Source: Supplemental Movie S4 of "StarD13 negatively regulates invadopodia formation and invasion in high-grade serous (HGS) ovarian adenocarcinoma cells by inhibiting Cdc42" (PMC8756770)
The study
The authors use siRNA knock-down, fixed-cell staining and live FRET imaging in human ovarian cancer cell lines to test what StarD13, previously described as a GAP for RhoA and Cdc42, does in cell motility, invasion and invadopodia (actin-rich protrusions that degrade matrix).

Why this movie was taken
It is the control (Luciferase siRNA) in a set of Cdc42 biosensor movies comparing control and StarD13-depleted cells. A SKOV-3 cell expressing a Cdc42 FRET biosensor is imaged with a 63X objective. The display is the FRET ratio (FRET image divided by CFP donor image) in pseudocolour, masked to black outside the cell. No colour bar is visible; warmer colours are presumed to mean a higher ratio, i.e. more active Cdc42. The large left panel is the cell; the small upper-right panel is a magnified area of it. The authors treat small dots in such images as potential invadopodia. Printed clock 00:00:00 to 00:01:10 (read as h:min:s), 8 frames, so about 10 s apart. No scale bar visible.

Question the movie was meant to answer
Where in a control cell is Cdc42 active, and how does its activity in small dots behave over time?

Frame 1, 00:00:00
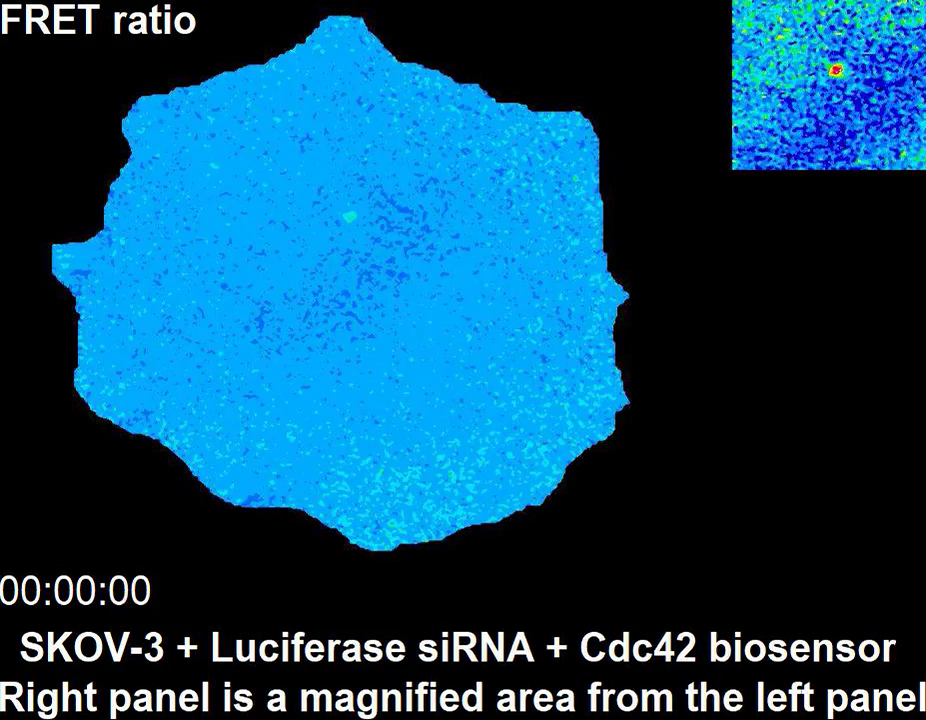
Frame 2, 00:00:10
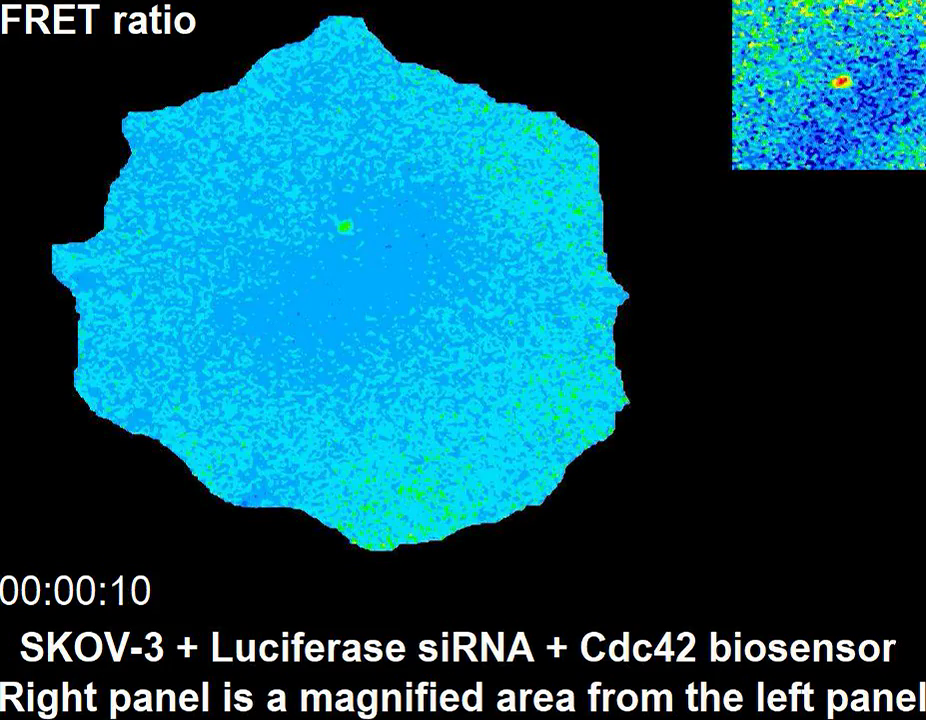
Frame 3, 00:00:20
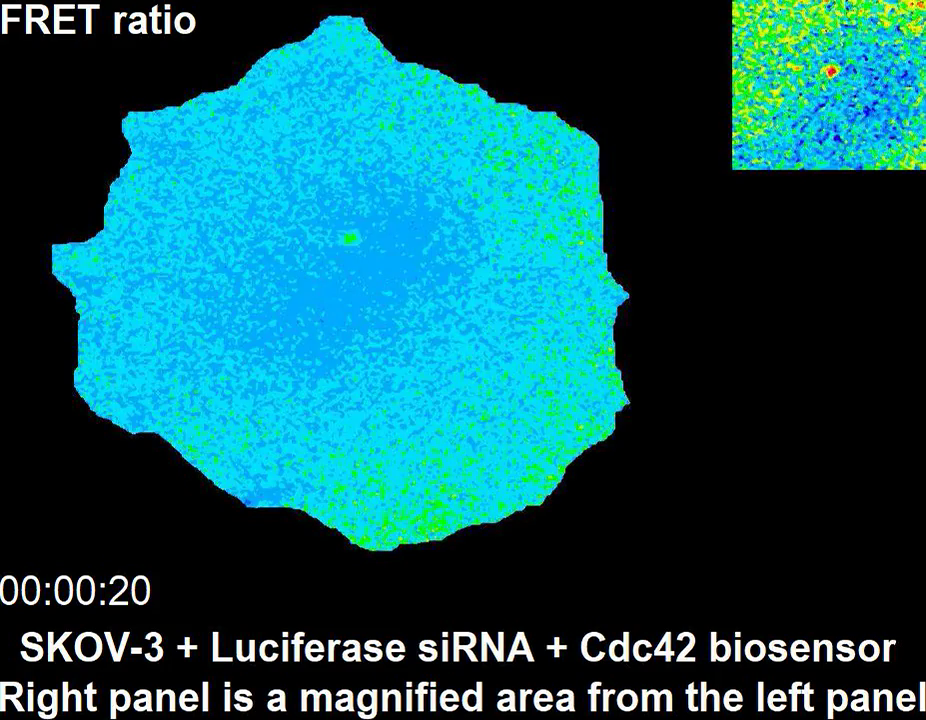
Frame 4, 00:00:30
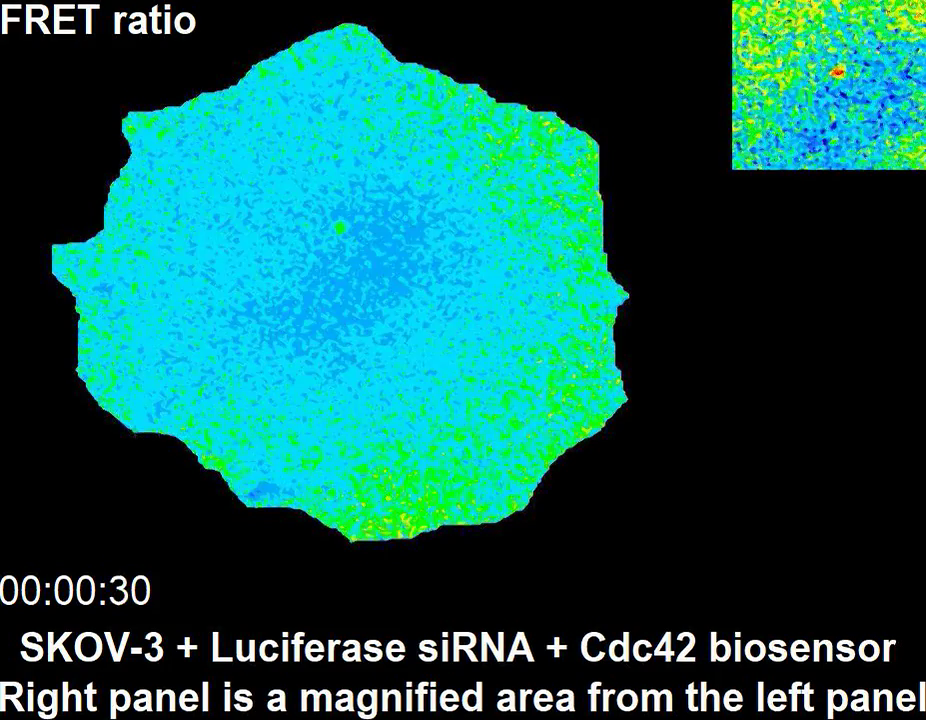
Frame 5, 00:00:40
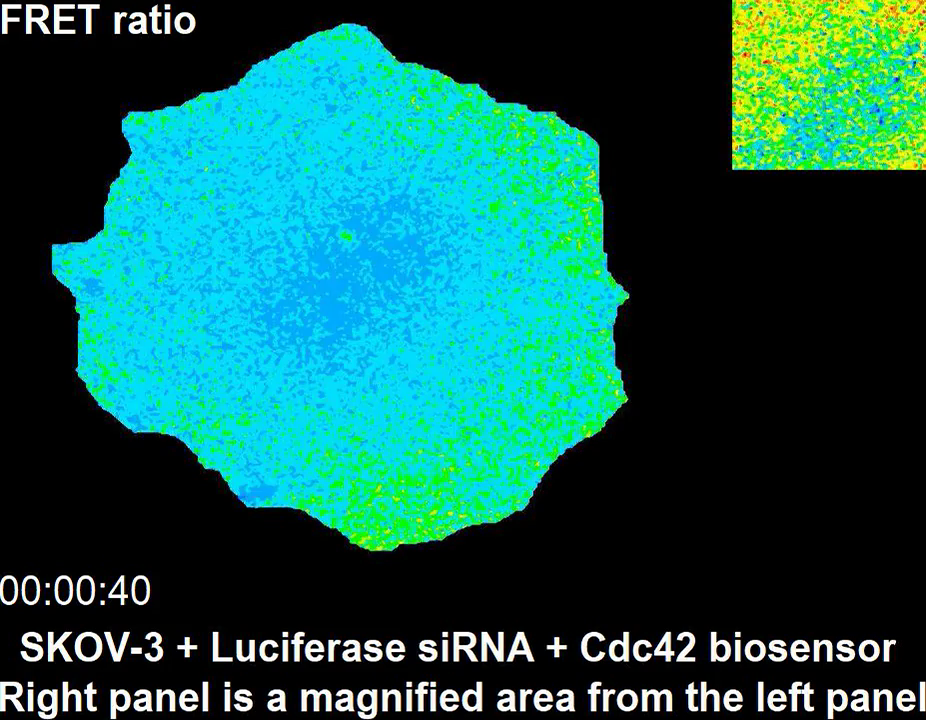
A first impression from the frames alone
Side-panel sequence is out of step and would misdate loss of the dot. Frames: the cell still has a dot at 40 and 50 s, while the side panel shown at 40 s is dotless and the panel is then absent. The notes match its five images to the cell at 10, 20, 30, 50 and 70 s. Read at face value, it shortens dot lifetime to about 30 s; read from the cell, the site persists to at least 50 s. It also makes the weak 0 s dot look strong. This matters directly for the study's question about dot duration.

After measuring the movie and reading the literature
Movie close-up runs ahead of its own cell
In this one control-cell movie, all five close-ups of a bright Cdc42 dot come from later cell frames (10, 20, 30, 50 and 70 seconds) than the 0 to 40 seconds shown, so the dot seems to vanish about 30 seconds too early, and the paper's figure appears to put evenly spaced times on the same unevenly spaced images.

What cannot be tested comes first: the raw stack and acquisition times are not available, so the cause of the mismatch and the accuracy of the printed clock are inferred. The evidence concerns one movie, one cell and one dot.

The study argues that active Cdc42 is short-lived in small dots of control cells and lasts longer when StarD13 is removed. When the control dot disappears is part of that argument, and this movie is its live example.

The first reader's observation is right. Fine noise acts as a fingerprint of each ratio image. All 5 of 5 close-ups, shown at 0, 10, 20, 30 and 40 s, come from the cell images at 10, 20, 30, 50 and 70 s, at one position and one scale. Correlations are 0.50-0.71 with the dot masked; all other pairs are 0.13 or less. The same test finds 13 of 13 close-ups in Movie S6 in step, so the fault was not seen in the only other movie where it could be tested.

In the cell panel the dot is weak at 0 s, strong at 10 s, clear to 50 s, marginal at 60 s and undetected at 70 s. The close-up instead shows a strong dot at 0 s and none at 40 s.

Figure 7E appears to use the same five images, labelled 10, 20, 30, 40 and 50 sec. The match is by eye, clear for four and weaker for the fifth. By the movie clock the last two are 50 and 70 s. The text says activity is lost after around 1 min, agreeing with the cell panel. So the stated duration survives; the close-up and figure labels mislead. The simplest cause is that selected crops were stacked as if consecutive.

Two points are weaker. The cell images at 30 and 40 s may be exchanged: outline and dot path against Movie S3 both prefer that order, but outline ordering failed on S6 and direct speckle matching to S3 found nothing. And the matching CFP spot in S3 dims sharply at its sixth frame, which could mean the structure itself is lost; yet the ratio dot is still strong at 50 s, a faint CFP spot remains nearby and a neighbouring spot stays bright.

The nearest opened papers are the source itself and the biosensor paper, which saw Cdc42 activity at podosomes fall within seconds. What is new is only a presentation error, with no new biology.

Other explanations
1. Each inset acquired at its displayed time: excluded by speckle identity with later main frames, 5 of 5. Below 1%.
2. Main panel mistimed while the inset is right: a constant delay cannot give the uneven offsets, and the main panel holds images between consecutive insets. About 3%; cannot be fully excluded without timestamps, and the possible frame 4/5 exchange shows the main order is not beyond doubt.
3. Match driven by the dot or smooth background: excluded; matches survive dot masking and high-pass filtering.
4. Contrast alone hides the dot: the inset has a different colour scaling, but inset 5 is frame 8, where the main panel also lacks a detectable dot.
5. Decoder repeats or drops: no repeated main frame (|r| at most 0.115), and decoding cannot desynchronise two areas of one frame.

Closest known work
Nearest: PMC8756770 (source, opened in passages): reports the dot and its loss at about 1 min. Left as new: only that the movie inset and Fig. 7E labels do not follow the movie clock.
PMC4010534 (opened, passages): the Cdc42 biosensor paper; activity at podosomes is high 5 s after cytochalasin D washout and lower at 10 s. Same: brief Cdc42 activity at actin-rich dots. Differs: podosomes, no timing error.
PMC7487901 (opened, passages): same protein and Cdc42 FRET in A549 invadopodia; no control-dot timing in the passages seen.
PMC8445963 and PMC8418531: abstracts only. No correction notice for the source appeared in one search.

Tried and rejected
Direct S4-to-S3 speckle matching gave no signal (at most 0.10), so S3-S4 pairing rests on dot path and outline only. S6-to-S5 dot matching gave no reliable order. Outline ordering is uninformative on S6, whose masks fall in groups, so it is not validated by a control. S3 drift by phase correlation was inconsistent between CFP and YFP and was not used. Side lead only: S8, labelled StarD13 siRNA, resembles the Luciferase cell of S7 (shape 0.95 vs 0.87; pattern 0.51-0.58 vs 0.25-0.33); best-fit scales vary and it was not verified.

